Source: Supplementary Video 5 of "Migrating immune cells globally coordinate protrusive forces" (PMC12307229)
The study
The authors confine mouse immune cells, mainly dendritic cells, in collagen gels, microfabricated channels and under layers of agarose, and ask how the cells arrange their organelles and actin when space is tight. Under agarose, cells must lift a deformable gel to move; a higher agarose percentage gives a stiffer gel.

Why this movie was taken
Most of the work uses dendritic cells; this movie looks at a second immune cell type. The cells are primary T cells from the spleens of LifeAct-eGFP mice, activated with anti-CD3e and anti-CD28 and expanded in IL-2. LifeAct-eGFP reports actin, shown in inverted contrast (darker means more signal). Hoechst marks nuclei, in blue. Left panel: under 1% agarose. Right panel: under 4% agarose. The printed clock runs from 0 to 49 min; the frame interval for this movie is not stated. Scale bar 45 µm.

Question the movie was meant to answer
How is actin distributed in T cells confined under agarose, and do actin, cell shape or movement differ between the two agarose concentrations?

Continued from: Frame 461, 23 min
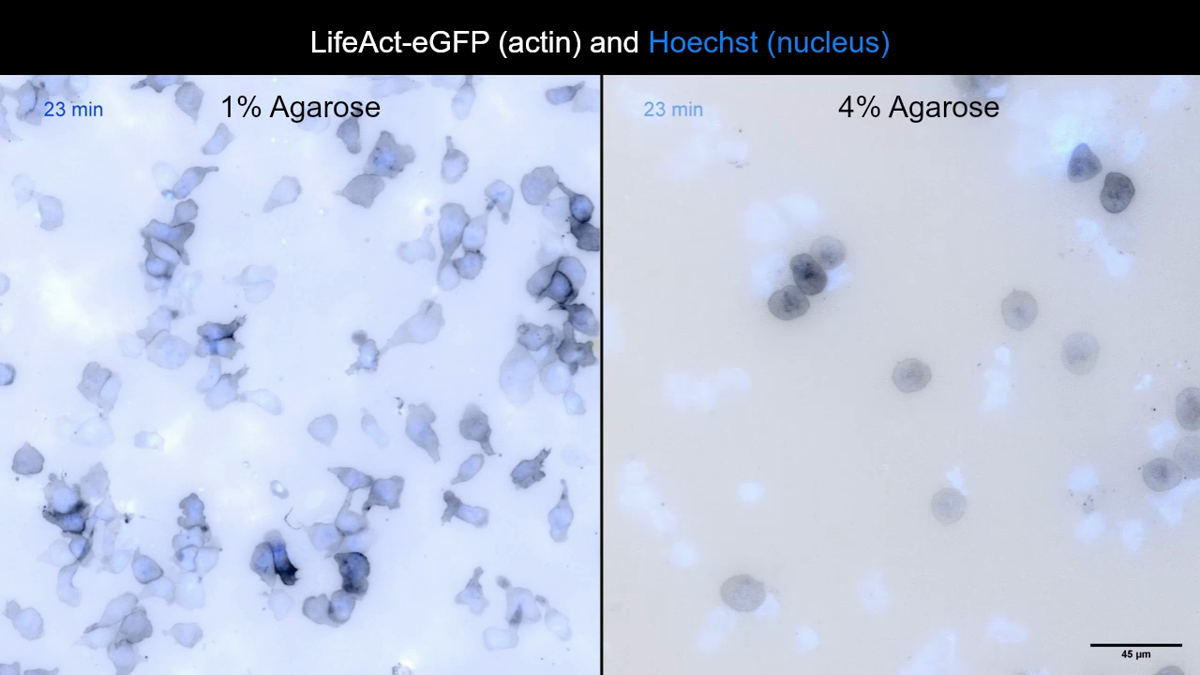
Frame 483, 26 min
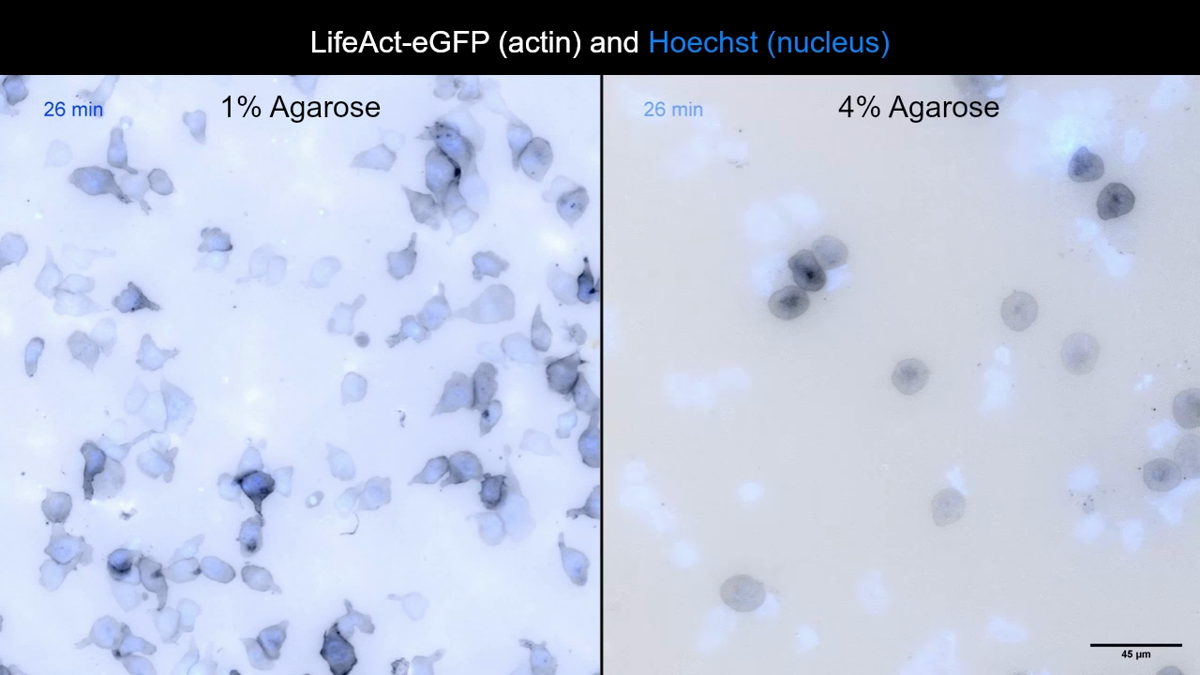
Under soft gel, the T cells keep crawling, and the two strongly labelled former partners now migrate apart, each covering roughly two body lengths. The upper one keeps an intensely LifeAct-labelled narrow end behind its nucleus as it advances, then broadens with angular projections among neighbours, its tail still reaching back to another cell. This again favours an actin-rich uropod that probably contracts to retract the rear. Nearby, a large pale cell trailing a long tail slides past a more strongly labelled one. LifeAct gathers into an intense focus where they cross at about 25 min, then fades by 26 min as the labelled cell rounds up. That could be a brief contractile or load-bearing response, though overlap adds signal.

Under stiff gel, the trio's middle cell recondenses its central LifeAct by 25 min and keeps a dark core, another assembly phase without travel. The mobile pair round up, one showing a clear central spot, so their corners were transient deformations rather than stable fronts.

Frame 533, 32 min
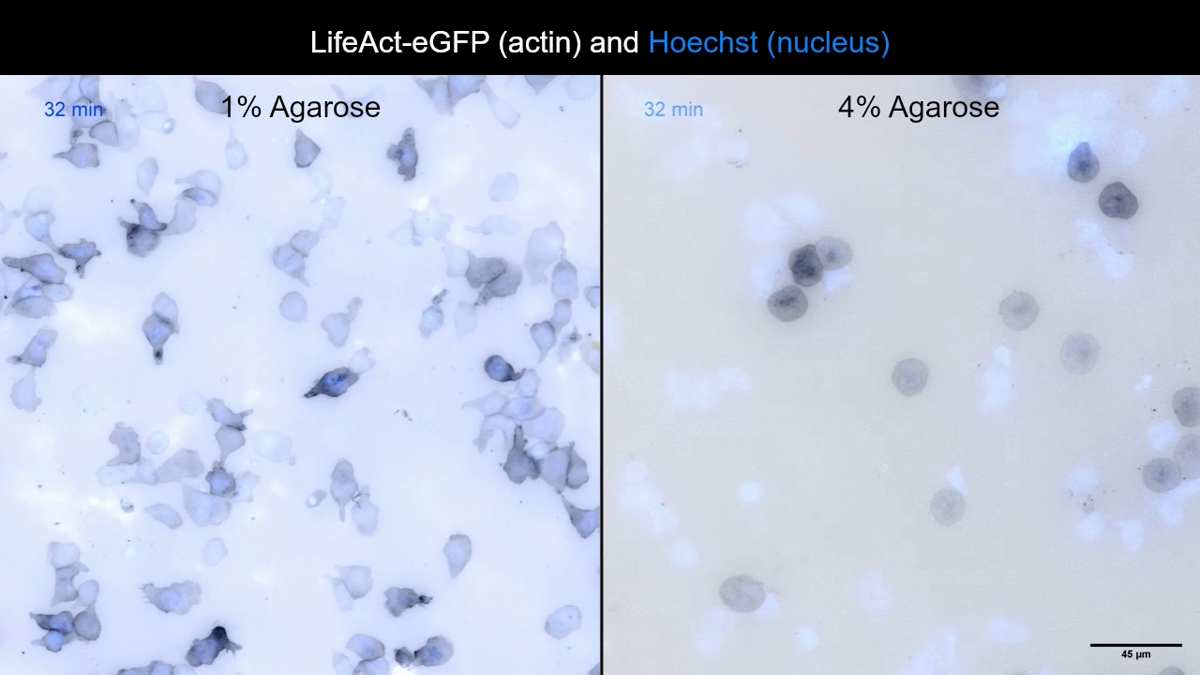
Under soft gel, the T cells keep crawling, turning and swapping neighbours. The strongly LifeAct-labelled cell in mid-field first advances for about two minutes, becomes blocky as it slows, then presses against paler neighbours. It turns and covers two body lengths between 30 and 32 min, stretched into a spindle with its darkest end behind it at 31 min. Reorienting along a new axis with actin still strong at the new rear probably means the front-rear polarity was rebuilt, and a pale cell moving just ahead may have opened the way. Another cell leaves the upper cluster trailing a thin tether, loses it by 29 min, and then joins a different cell, consistent with weak adhesion. Cells also gather in a new dense group nearby.

Under stiff gel, the T cells cycle shape without sustained travel. One of the mobile pair flattens by 28 min, becomes angular, and is round again by 32 min. The trio's middle cell replaces its compact core with a broader, mottled patch. An isolated round cell starts to lose its distinct central spot from about 28 min, its centre fading by roughly a quarter while its rim holds. A second isolated cell keeps its spot, so this is a change in one cell's actin rather than bleaching of the field.

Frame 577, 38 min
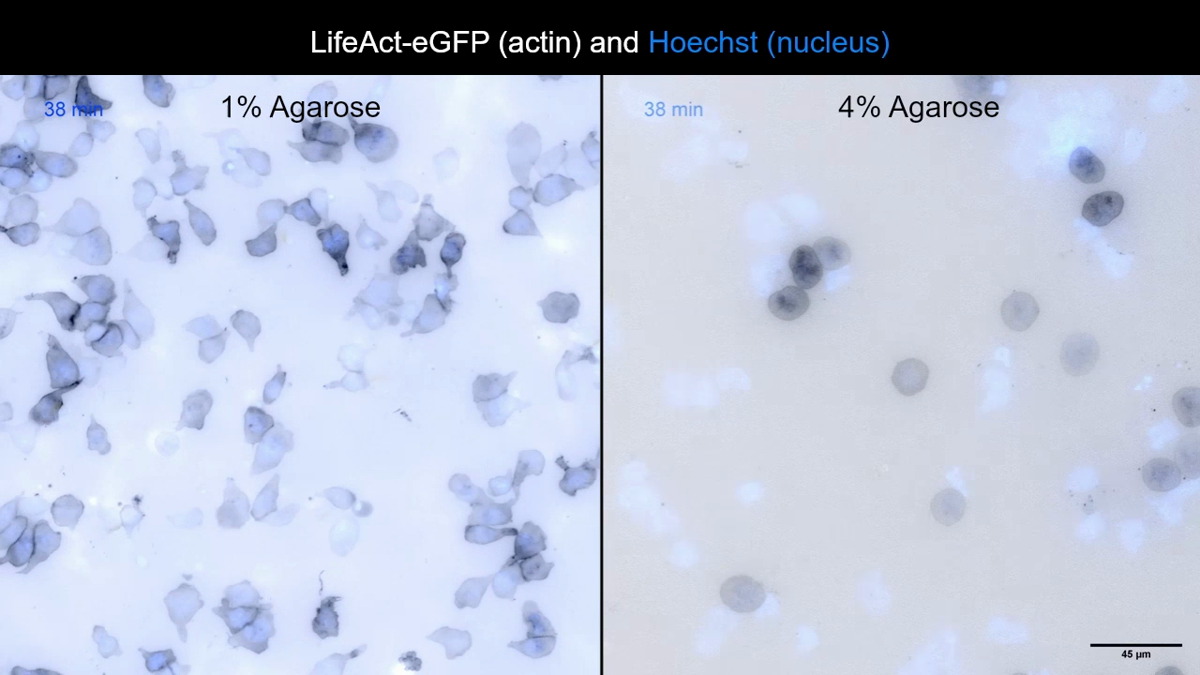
Under soft gel, the T cells combine persistent migration with short-lived grouping. The strongly LifeAct-labelled cell that had just reoriented now turns once more, then advances steadily for roughly three body lengths. It shortens around 35 min and lengthens again by 37 min, with a narrow, actin-rich end behind the nucleus for most of the run, so the rebuilt polarity is durable. Cycles of uropod contraction and forward extension could explain the length changes, although myosin is unseen. Meanwhile, a crowded knot develops sharp LifeAct lines at its contacts by 35 min, opens into strands, and leaves a smaller cluster by 38 min, consistent with reversible adhesion.

Under stiff gel, one isolated cell loses its central actin pool: its LifeAct centre fades until it is dimmer than its rim, leaving a ring, and its outline and interior almost stop changing. Its size hardly alters, so the earlier dark centre was not just thickness. The cell may be dying or shutting down, but neither is reported here. Its isolated neighbour keeps a shifting central spot. The trio's middle cell tightens its core modestly around 35 min and loosens it again by 38 min. One of the mobile pair becomes oval and shifts by less than half a body length while dead nuclei stay put.

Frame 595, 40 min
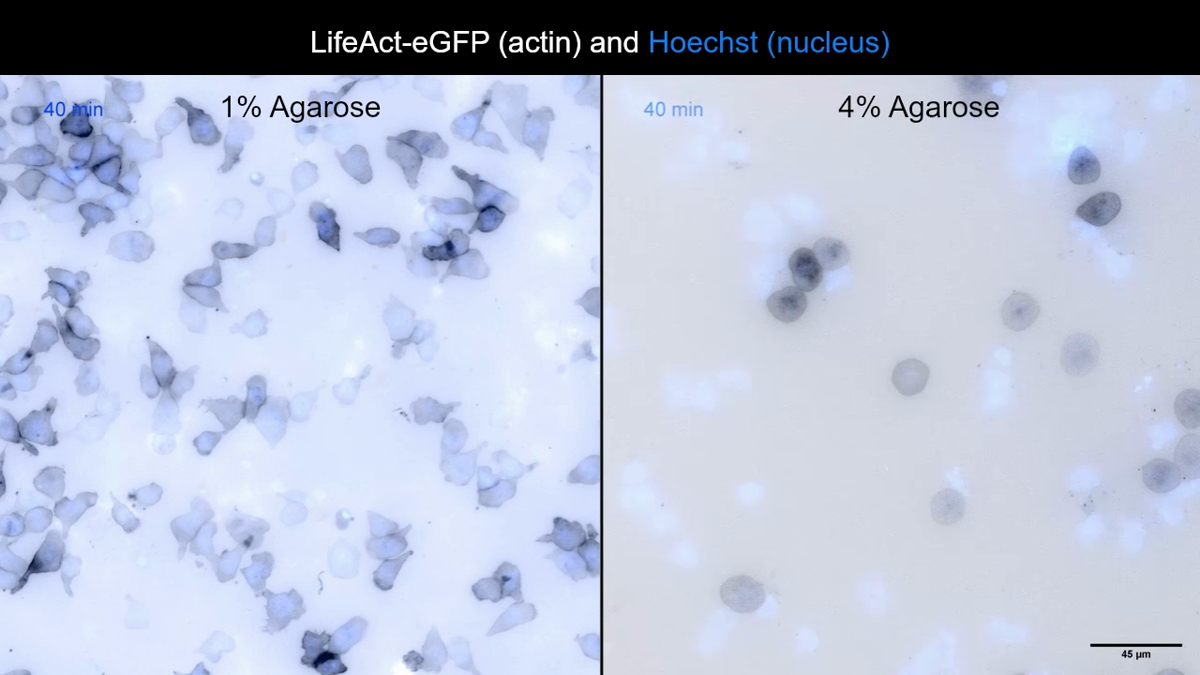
Under soft gel, the T cells shift from scattered crawling to crowding. Near the upper edge, cells converge into a packed group of a dozen or more, with LifeAct sharpening along contacts by 40 min. One joins after steadily advancing with its dark tail behind. A lower knot meanwhile opens, and one of its cells crawls away for roughly two body lengths, with a small LifeAct-dense spot at its trailing tip throughout. This is probably another persistent uropod pool, though carried debris is possible. One cell of a nearby pair draws out a long neck as it leaves its partner, consistent with adhesion resisting detachment. The strongly labelled mid-field cell stalls: it loses its narrow end, turns ragged, then narrows into a spindle with little travel, so elongation alone does not ensure migration.

Under stiff gel, one of the mobile pair becomes pear-shaped and the other grows a blunt point, without travel. The trio's middle cell keeps its dark centre. The isolated cell that lost its central actin stays a motionless LifeAct ring around a pale centre, while another isolated cell still rearranges its central spot. Being round and stationary therefore does not mean being inert.

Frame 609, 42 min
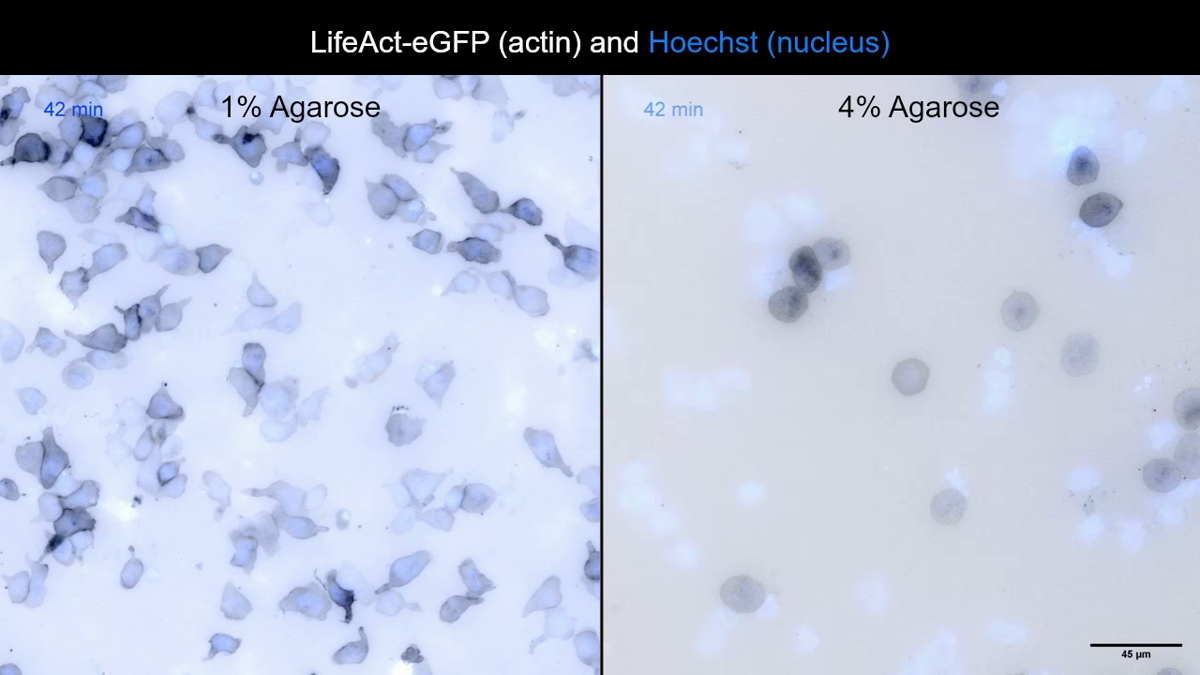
Under soft gel, the T cells switch back from crowding to directed crawling. The strongly LifeAct-labelled mid-field cell, stalled at 40 min, sets off again for a little over one body length. It narrows to a teardrop with an actin-dense tail behind its nucleus, then broadens as it reaches neighbours. Its stall was therefore a pause, and the tail forming behind renewed movement again suggests a contractile uropod. An intensely labelled cell near the lower edge also crawls inward with its darkest end trailing. Two cells farther right draw apart while joined by a LifeAct-rich neck, consistent with adhesion resisting detachment. The upper cluster spreads into a looser band, while cells below it gather into a small group with sharper LifeAct at contacts, where overlap may add signal.

Under stiff gel, one of the mobile pair stays pear-shaped and the other becomes lemon-shaped, without travel. The trio keeps central actin and isolated cells stay round, so the contrast in polarity and movement persists.

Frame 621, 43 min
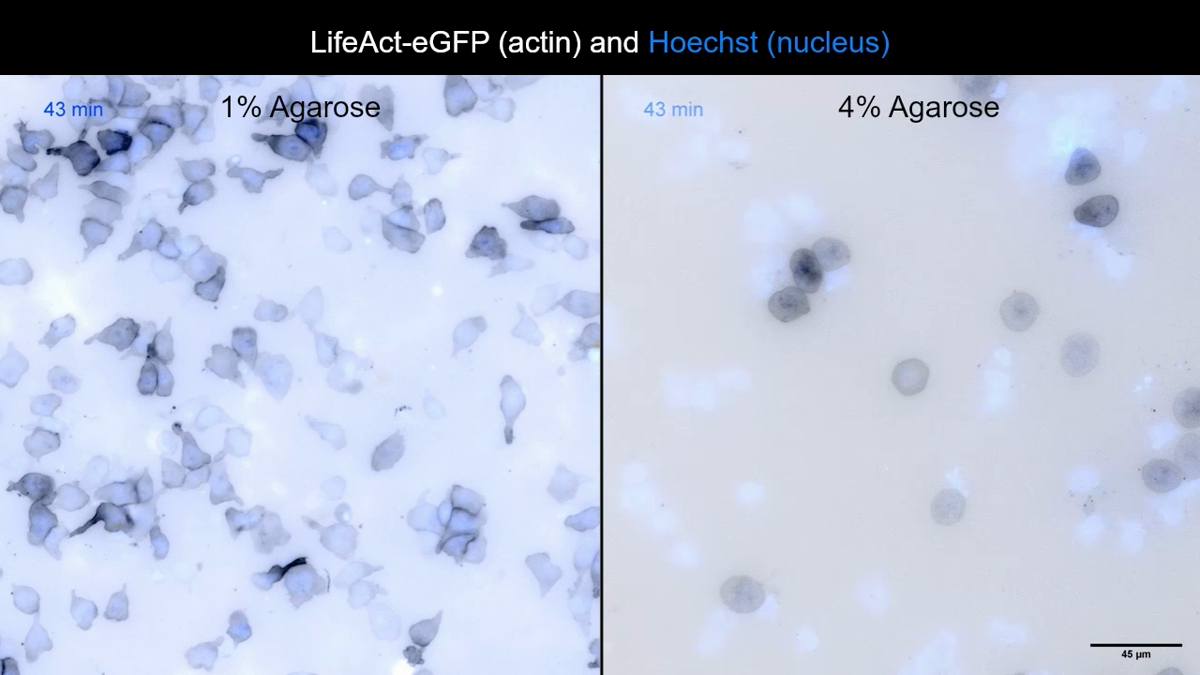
Under soft gel, the T cells keep crawling while squeezing past one another, and LifeAct builds where they are pinched. In a short row of cells left of mid-field, contact actin first sharpens, then the middle cells slip out sideways and leave an intense focus at the narrow junction behind them. That could be rear contraction or resisted detachment, with overlap adding signal. Just above, a spiky cell compacts, turns and crawls about one and a half body lengths with a dark tail following, again consistent with polarity being rebuilt. Another cell leaves a compact spot near its retreating tail tip while the tip itself stays LifeAct-rich, so not every spot at a tail belongs to the uropod; this one may be debris or shed membrane. The intensely labelled cell near the lower edge flattens against a pale neighbour, concentrating LifeAct along one side, and a new rosette gathers nearby.

Under stiff gel, one of the mobile pair bends from lemon- to bean-shaped without travel. The trio keeps central actin. Of the isolated cells, one still reworks its central spot, and the ring-like one remains still.

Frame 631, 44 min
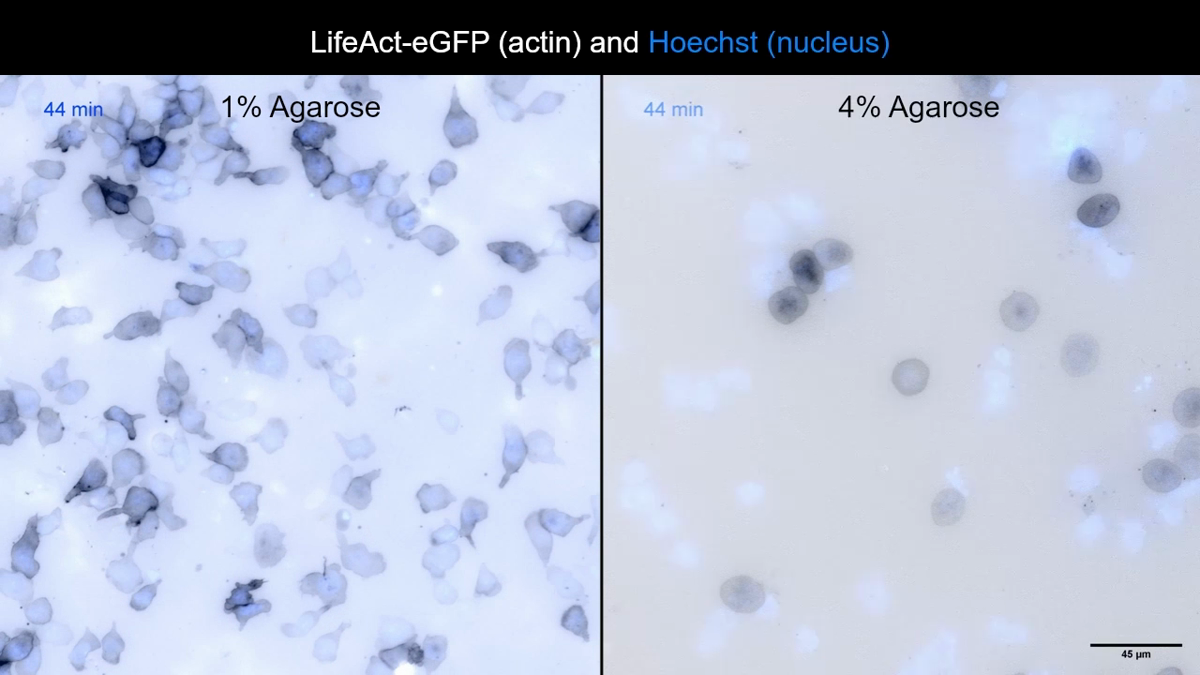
Under soft gel, the T cells turn contacts over within a minute, with LifeAct following the changes. The intense focus left of mid-field disperses as the strongest-labelled cell of that junction slips away by more than a body length. The cell rounds, then bends into a crescent whose narrow end switches sides, probably while it rebuilds polarity. The focus therefore depended on the contact or on the act of detaching. Farther up, a strongly labelled cell swings its narrow tail behind it and drives into a pale pair. LifeAct lines deepen as it wedges between or over them, through compression, overlap or both. The intensely labelled cell near the lower edge peels off its flattened contact and crumples into a spiky body, so its actin stays high after separation. The rosette loosens while a file forms near the top.

Under stiff gel, the lower cell of the mobile pair loses its bean-shaped notch and becomes oval, and the upper one turns pear-shaped, without travel. The trio's middle cell keeps its dark core, and isolated cells stay round.

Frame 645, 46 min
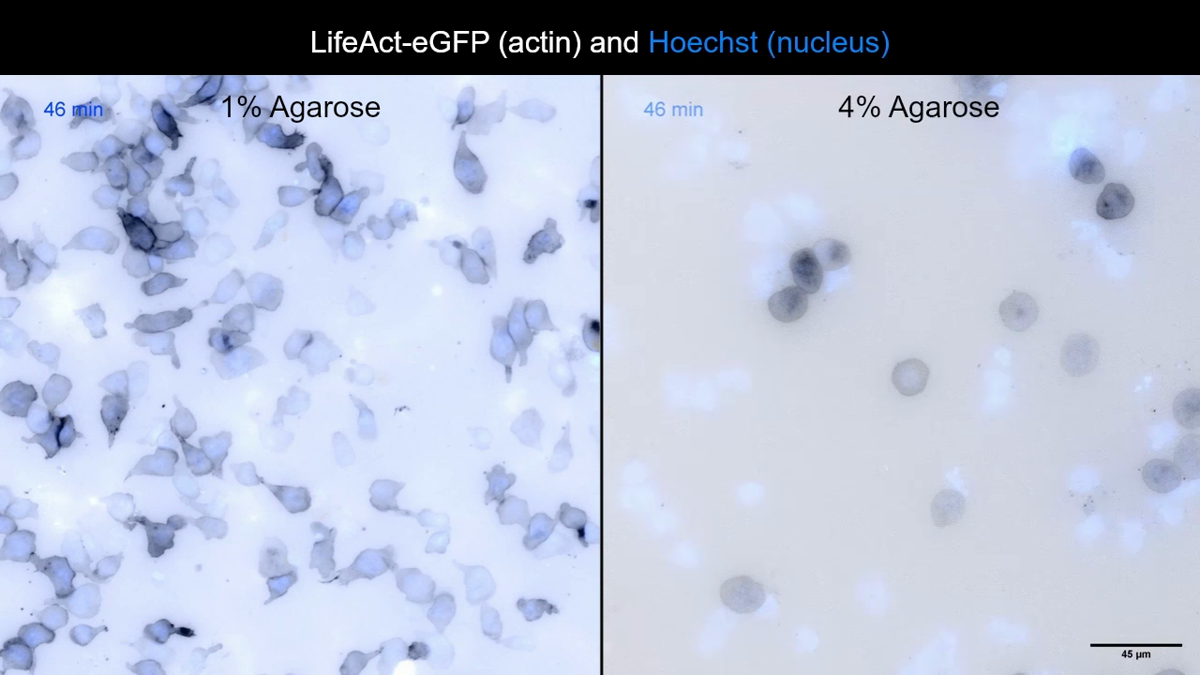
Under soft gel, the T cells turn confused contacts back into directed crawling by rebuilding an actin-rich rear. The spiky cell near the lower edge is the clearest case: by 45 min it narrows to a teardrop, then crawls about two body lengths along the lower edge, its intense LifeAct gathered into a compact knob that trails to 46 min. Crumpling was thus a pause, and the knob is probably a contracting uropod. Near the upper cluster, the strongly labelled wedging cell stretches into a spindle, slides about a body length past its neighbours, then broadens against pale cells. Left of mid-field, a new pair forms a sharp LifeAct line that lasts until 46 min, from adhesion, compression or two overlapping cortices.

Under stiff gel, the lower cell of the mobile pair squares off, rounds up and shifts about half a body length while dead nuclei stay put. Its partner hardly moves. This again is shuffling without a tail. The trio's middle cell keeps its dark core, and isolated cells stay round.

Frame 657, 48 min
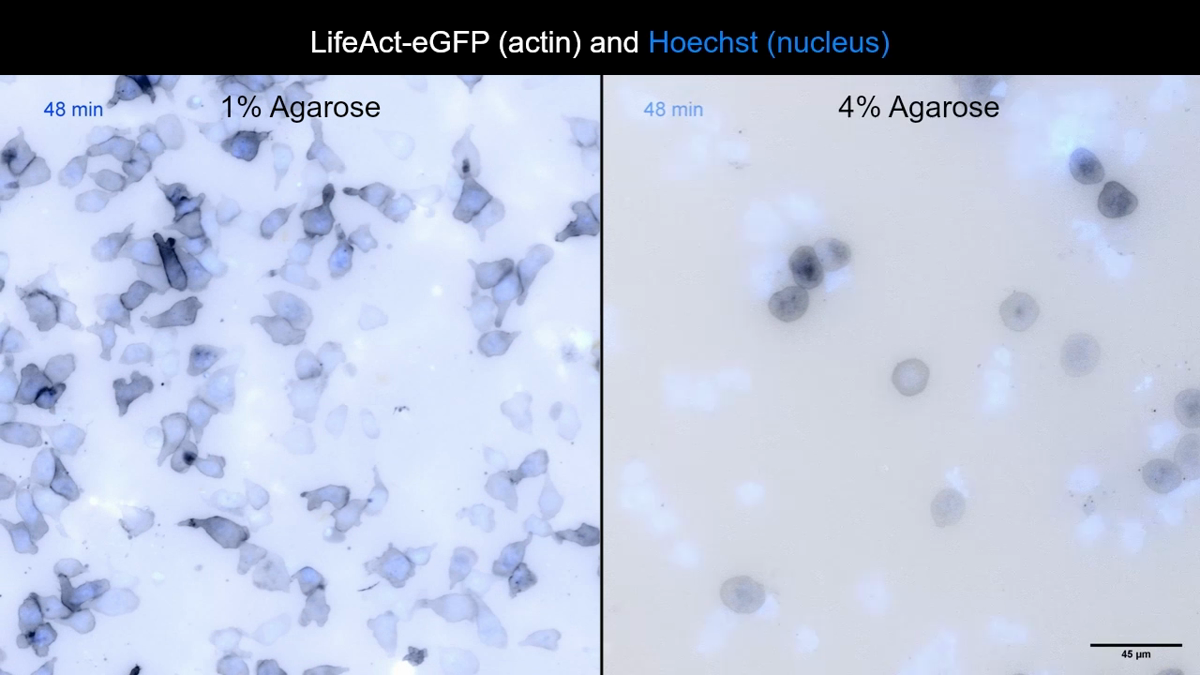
Under soft gel, the T cells repeat the pause-and-rebuild cycle, and one near the upper cluster shows its steps. This intensely labelled cell compacts into a blocky body, gathers LifeAct into a small knob at one corner by mid-interval, then narrows into a rod and advances by over half a body length with the knob carried at its forked rear. Because the knob is visible for half a minute or so before the cell elongates, actin accumulation at the new rear probably accompanies the restart of polarity rather than simply following travel; myosin contraction there is inferred.

In a nearby group, a very intense focus forms where one cell's neck meets a neighbour. It lasts under a minute and has dispersed by 48 min, when the neighbour's tail has pulled free, consistent with resisted detachment, though overlap could add signal.

Under stiff gel, the lower cell of the mobile pair becomes bluntly triangular without travelling. The trio's middle cell condenses its central LifeAct again around 47 min while rounding slightly, so thickening may contribute. Isolated cells stay round.

